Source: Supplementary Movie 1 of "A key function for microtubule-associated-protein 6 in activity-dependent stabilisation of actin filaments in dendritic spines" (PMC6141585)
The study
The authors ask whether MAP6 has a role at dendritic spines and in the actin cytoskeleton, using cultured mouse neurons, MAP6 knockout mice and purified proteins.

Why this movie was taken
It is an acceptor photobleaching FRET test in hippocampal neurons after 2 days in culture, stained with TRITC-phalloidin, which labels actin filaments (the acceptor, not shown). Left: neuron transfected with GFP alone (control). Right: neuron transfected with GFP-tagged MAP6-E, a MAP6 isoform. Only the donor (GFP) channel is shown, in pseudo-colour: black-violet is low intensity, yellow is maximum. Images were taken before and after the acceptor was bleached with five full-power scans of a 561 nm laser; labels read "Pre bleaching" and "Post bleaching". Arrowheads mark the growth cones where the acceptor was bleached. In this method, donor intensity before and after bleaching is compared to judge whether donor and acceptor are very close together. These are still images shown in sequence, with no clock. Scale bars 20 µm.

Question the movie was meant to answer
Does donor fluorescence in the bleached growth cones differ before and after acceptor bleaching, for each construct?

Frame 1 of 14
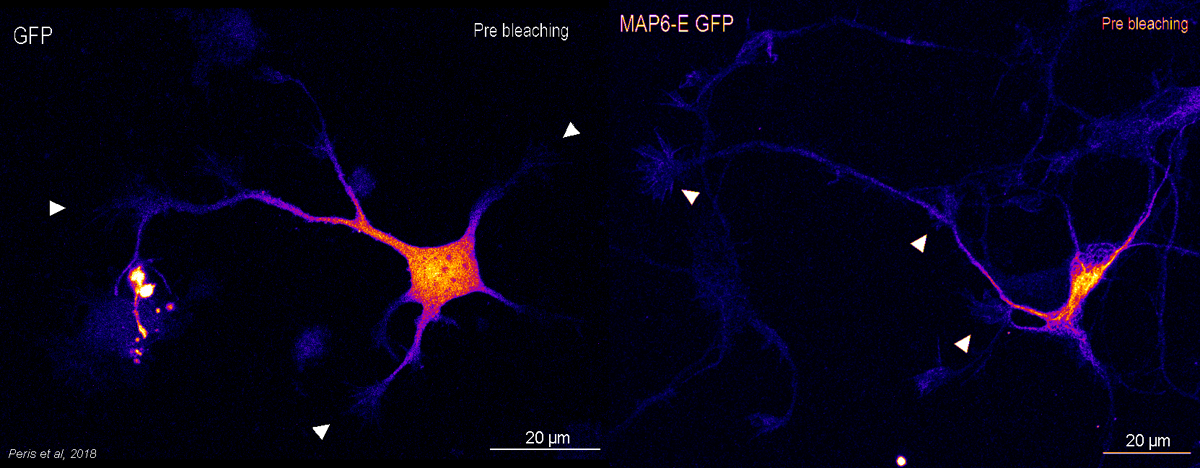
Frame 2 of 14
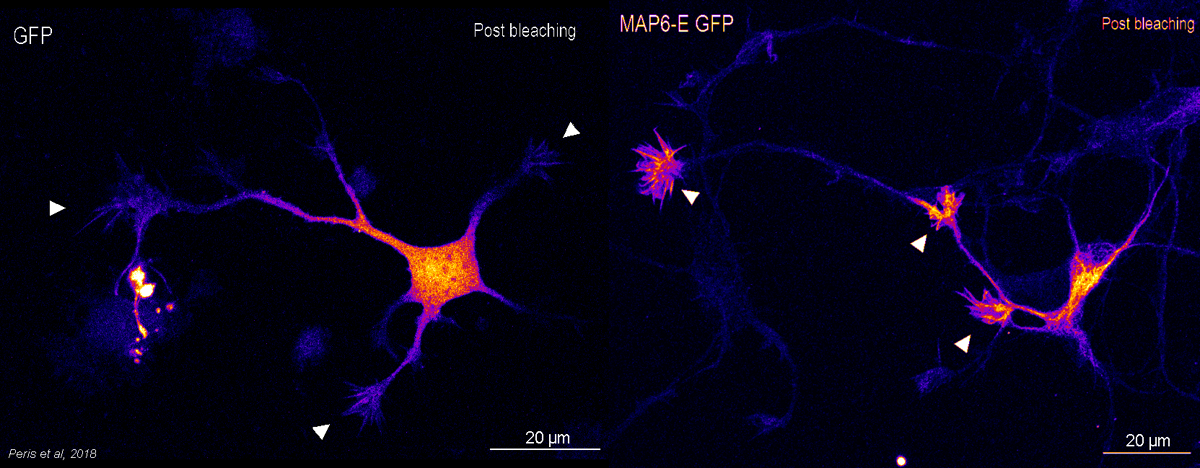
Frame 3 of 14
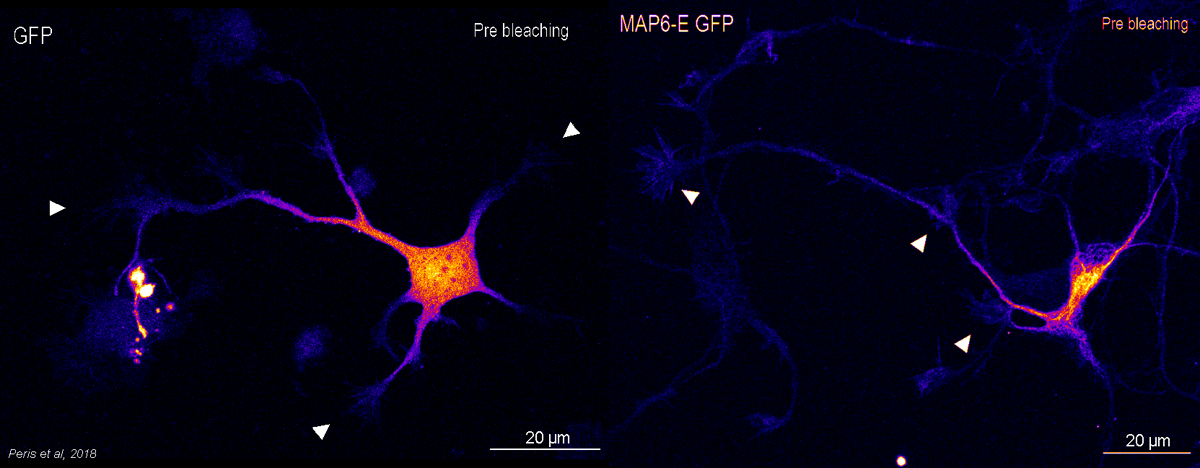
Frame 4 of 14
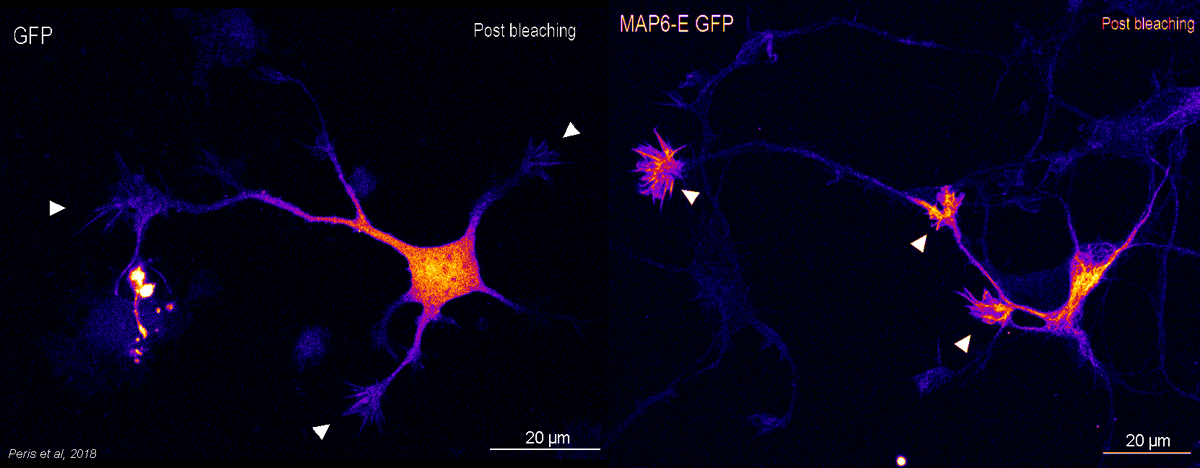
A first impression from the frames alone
Free GFP, the non-interacting control, also brightens where the acceptor was bleached. Filopodia that were barely visible before bleaching become distinct in all three marked control cones, roughly two- to fourfold from a very low baseline, while the cell body and most unbleached neurites hold steady. Taken literally, that rise would mean an apparent efficiency of about 50 to 75% (1 - pre/post), which chance proximity to labelled actin cannot plausibly give a soluble protein. A TRITC photoproduct emitting in the GFP channel, GFP trapped against actin by fixation, or an offset in the display could each contribute. The increase favours actin-rich filopodia, so it may report where TRITC-phalloidin is rather than where GFP is. The same additive signal could be present in the MAP6-E cones.

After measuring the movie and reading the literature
The "no-interaction" control also brightens after bleaching
In the one control neuron shown, all three bleached growth cones become more than twice as bright in the green channel, although the paper reports no average change for this control; whether the bleached actin dye itself causes this is untested.

The decisive test, bleaching phalloidin-stained cones without GFP, cannot be run from this material, and the paper's own 35 control cones average 1.4%. What follows concerns three cones of one neuron.

Soluble GFP should not sit close enough to actin filaments to lose its light to a dye on them. Here it is the negative control for MAP6, so destroying the dye should leave its green signal unchanged. In the example shown it does not. All 3 of 3 marked cones brighten, 2.3- to 3.7-fold in display units, while unbleached parts of the same cell stay near 1.0. The gain ends at the bleach box. The file holds one image pair per construct.

If every GFP molecule regained the same share of its light, bright pixels would gain most. Across whole control cones they do not: slopes of gain on starting signal are 0.11 to 0.35, where noise-matched simulation expects 1.1 to 1.8. Filopodia gain most, and the GFP-rich axon entering the left box gains little, as in the phalloidin image of Fig. 3d. But within filopodia the gain does rise with starting signal (slopes 1.76 and 1.06), so a uniform added layer is also rejected, and one of three MAP6-E cones gives the same flat result as the controls. What survives is that gain follows actin-rich places. Both a green product of bleached TRITC and energy transfer that depends on actin density predict this.

I slightly favour the product, because the decoded efficiencies, 55-73%, are large for a soluble protein, and such dye conversion is known. Fixation-induced false FRET is a real rival, and a removed offset of only 10 units would lower the figures to 34-41%, near the top of the plotted control range, about 37%.

The paper prints the same brightening cell beside the words "no transfer of fluorescence was observed". It lists an acceptor-alone control but I found no values. This does not overturn the MAP6 result: its gains are several times larger, and the paper reports separate biochemical binding of Mc modules to actin. The modest conclusion is that the illustrated control is not flat and seems unrepresentative of, or differently scaled from, the plotted data.

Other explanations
1. Proximity FRET whose efficiency varies with actin density (GFP fixed among dense filaments): about 25%. For: it also makes gain follow actin and rise with donor within filopodia; fixation gave false-positive acceptor-bleach FRET for tight-junction proteins. Against: size for a soluble protein; Supplementary Fig. 2 shows GFP diffuse, not on stress fibres, in fibroblasts.
2. Offset or contrast stretch enlarging a small rise: about 20% as the main reason the percentages are high, and likely a contributor. A removed pedestal of 10 units gives 34-41%, 30 units 19-24%, close to the plotted range. It cannot create the rise, since unbleached parts stay near 1.0.
3. A selected or atypical control neuron: compatible with all of the above; the plot (-37 to +37%, by eye) suggests the example is not typical.
4. 561 nm light changing GFP itself: about 5%. It should scale with GFP; the axon within the left box and the soma patch gain little.
5. Focus, drift or splicing: <1%.
Remaining few percent: unlisted causes.

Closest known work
Nearest: PMC2571114 (opened, passages): a bleached acceptor can yield a photoproduct that adds to the post-bleach donor signal and overestimates FRET; gives the correction. The possible mechanism is thus known; left as new is only that this paper's illustrated GFP/TRITC-phalloidin control brightens in 3 of 3 cones.
PMC8246296 (opened, passages): blue conversion in all dyes examined, rhodamines included; Cy3B bleached at 561 nm appears at 488 excitation, 500-549 nm. Different dye, not FRET.
PMC11543600 (opened, passages): photoconversion can bias FRET and lifetime; other dyes.
PMC13183658 (opened, passages): false-positive acceptor-bleach FRET after fixation, no photoproduct seen; CFP/YFP. Supports the rival.
PMC8131560 (opened, passages): MAP6 review citing the actin result; the control is not discussed in passages returned.
PMC3072413 (not opened; search text only): photoactivation of cyan proteins at YFP excitation.
None found reports this for GFP with TRITC-phalloidin; the searches cover only open titles and abstracts.

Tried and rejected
Focus, gain, drift: rejected by unbleached structures near 1.0. First regression included arrowhead pixels; masked. My first conclusion, that gain is simply independent of GFP, is withdrawn: it holds for whole cones but not within filopodia. Prebleach signal in MAP6-E cones (7-12) is about that of dim neighbouring cones (11-13), so how much is MAP6-E is unclear. An unmarked spot by the MAP6-E soma gained 10 units (E 18%); cause not established. Not possible: a phalloidin-only cone inside a bleach box (none identified) and pixel correlation with acceptor.

